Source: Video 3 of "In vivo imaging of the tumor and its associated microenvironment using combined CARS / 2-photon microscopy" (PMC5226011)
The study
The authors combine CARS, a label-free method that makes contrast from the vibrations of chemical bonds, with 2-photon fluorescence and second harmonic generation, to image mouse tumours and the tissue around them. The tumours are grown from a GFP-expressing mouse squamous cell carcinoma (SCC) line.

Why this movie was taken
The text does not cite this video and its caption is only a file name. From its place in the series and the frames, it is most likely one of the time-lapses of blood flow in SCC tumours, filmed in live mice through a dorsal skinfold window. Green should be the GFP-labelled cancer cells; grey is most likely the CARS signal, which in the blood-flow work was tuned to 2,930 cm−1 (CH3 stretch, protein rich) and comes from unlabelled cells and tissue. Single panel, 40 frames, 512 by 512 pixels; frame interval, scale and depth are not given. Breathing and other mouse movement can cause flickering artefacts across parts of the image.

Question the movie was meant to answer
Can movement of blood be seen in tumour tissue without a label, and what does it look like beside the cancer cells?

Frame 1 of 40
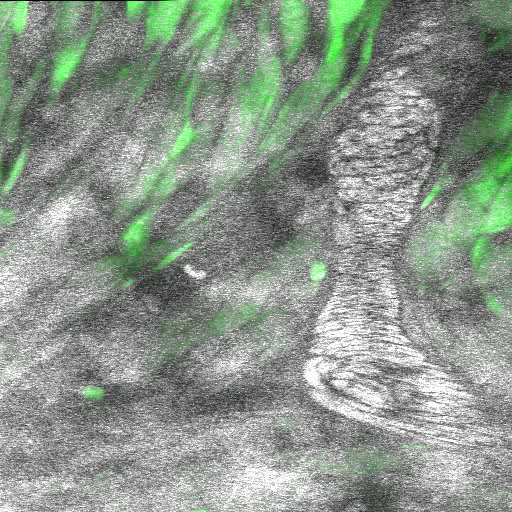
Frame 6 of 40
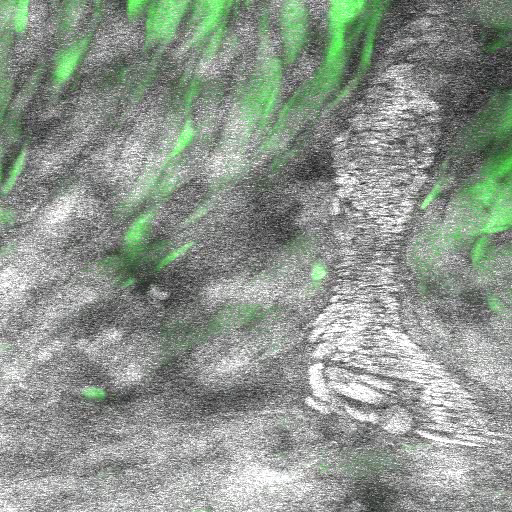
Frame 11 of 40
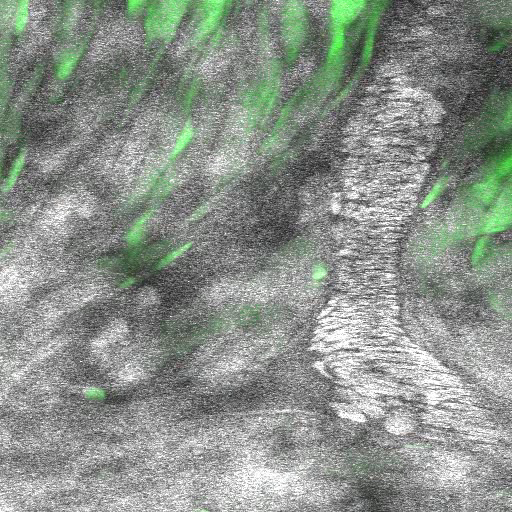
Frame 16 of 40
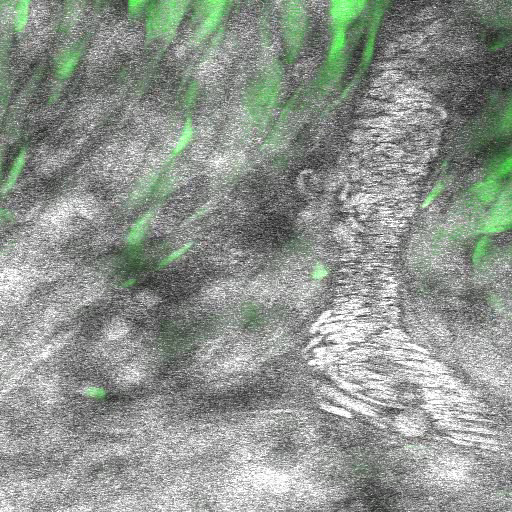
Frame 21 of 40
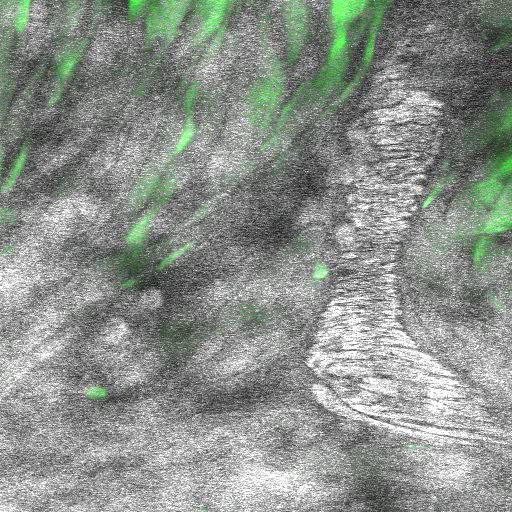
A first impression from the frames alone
A round cell creeps along the wall for about ten frames, then vanishes, and a continuous red-cell file returns at once. Seen: a smooth, round, pale cell is absent at frame 5 and present at frame 6. It slides only a fraction of its diameter while red-cell streaks beside it change every frame, and it is gone at frame 17. The wall layer leading to it is broken or sparse for much of its stay, and a continuous file lines the wall at frame 17. Established: leukocytes adhere in low-shear parts of venules and disturb red-cell traffic. Inference: one adherent leukocyte may change the local red-cell layer, and its detachment may restore it. The layer also breaks later with no such cell present, so cause is not shown.

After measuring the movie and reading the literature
A round blood cell parks briefly at bend
In one mouse tumour vessel, one smooth round unlabelled cell, probably a white blood cell, stays at the outer wall of a bend for 11 of 40 frames, creeps downstream and leaves; the red-cell layer just downstream is thinner during its stay, while the layer upstream is as patchy with it as without it.

A tumour vessel narrows, widens and bends to the right. Red cells cross it as streaks that change every frame. At frame 6 a smooth pale disc, about 28 by 24 pixels, stands at the outer wall past the bend. It is present in 11 of 40 frames (6-16). A disc-and-halo fit separates those 11 from the other 29. The cell creeps about 13 pixels downstream, fastest in its last step, while surrounding tissue moves less than one pixel. It arrives and leaves at full contrast, which argues against a focus shift, and shows no green signal. An adherent leukocyte is the likeliest reading. Neither identity nor adhesion was tested: there is no marker, z-stack, scale or frame time.

The main interpretation, that the cell breaks the red-cell layer leading to it and its departure restores it, did not pass. Upstream coverage is 0.76 with the cell and 0.78 without. Strong gaps occur in 2 of 11 frames with it and 6 of 29 without. The layer that is complete at frame 17 is broken again at frame 18. One upstream segment does dim from frames 1-5, but it does not recover after the cell leaves. Some flicker may be drawn by the scan: a red cell moving with it is stretched into a long band, a distortion the authors themselves use for fast flow. The scan direction here is not stated.

What may change is downstream. For about 40 pixels past the cell, the wall layer is dimmer than before and after (p=0.0004 and 0.0009). Against this, a first, simpler measure gave p=0.075, a shift test of the continuous run gave p=0.05, the segments were a second look, and it is one event. Farther on the drop is absent, and an inner lane there is even brighter. Cause is untested.

Averaging reveals a second dark-ringed body fixed beside the parking place through about frame 28. It may be another adherent cell or out-of-plane wall. Sheltering by it is possible, since drag falls when two spheres touch, but the opened study found capture on the downstream side, which is not the arrangement here.

Arrest and release were found in 0 of 3 other flow movies; one holds a lasting round cell in a little-moving branch, and the check of the other two was coarse. The source text and Fig. 5 do not report the event. Leukocyte arrest and local flow disturbance are well known. This is one attractive label-free example of a known kind.

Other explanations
1. A fixed cell enters and leaves the focal plane (about 10%). For: one plane; the second body and other wall cells change contrast over time. Against: one-frame changes at full contrast, stable sharpness, drift under 1 px, and the cell moves while neighbours do not. A z-stack is missing.
2. A stalled red cell (about 8%). For: no scale, no marker. Against: red-cell-like objects at the upper left wall look like commas or rings, this one is a smooth disc.
3. SCC cell (about 4%). Against: no green excess. GFP loss or another tumour or host cell cannot be excluded.
4. Scan stretching makes the 'continuous file' (about 65% as the main source of its on-off look). For: a cell scanned along its motion lengthens without limit as speeds match (PMC6610068), and the source authors use this distortion. Against: scan direction is unstated; it does not predict a deficit only downstream.
5. The downstream thinning is chance, slow drift or selection of segments (about 40%). For: one event, circular-shift p=0.05, first measure p=0.075, later brightening. Against: lower than both before and after, and local to the wall.

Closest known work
Nearest opened: PMC3281875 (passages). Flow chamber and simulation: adherent neutrophils and tumour cells change near-wall shear, and drag is least when two spheres touch. Same: a stuck cell disturbs local flow. Differs: in vitro, no red-cell layer. Left as new: only one label-free in vivo example in a tumour vessel, with a possible short red-cell shadow.
PMC6610068 (opened, passages): scan direction stretches red cells. Same: offers an explanation for long bands. Differs: brain line scans, no leukocyte.
PMC5109028 (opened, passages): label-free third-harmonic imaging of human leukocytes, also in vivo. Differs: other contrast, counts rather than adhesion.
PMC6008471 (not opened, abstract): leukocyte adhesion is maximal near the capillary-to-venule transition, in a microfluidic model.
PMC6699825 (not opened, abstract): neutrophil arrest in mouse venules, molecular.
No paper returned by the searches showed this exact event by CARS; the searches were short and cover open papers only.

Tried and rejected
Repeated frames: frame difference is uniform at 29.7-31.7, none found. Drift: under 1 px. Focus change: sharpness stable. Cancer cell: no green excess. Simple wall-band intensity: upstream 167.7 with the cell, 167.3 in frames 17-40 but 185 in frames 1-5 (circular p=0.45); downstream p=0.075. Tissue-normalised shorter segments were tried after that and gave the downstream deficit, so they are a second look and not an independent test. Upstream breakage as an effect of the cell: rejected. Lasting restoration at frame 17: rejected, broken again at 18. Speed in micrometres per second: impossible without scale and interval.

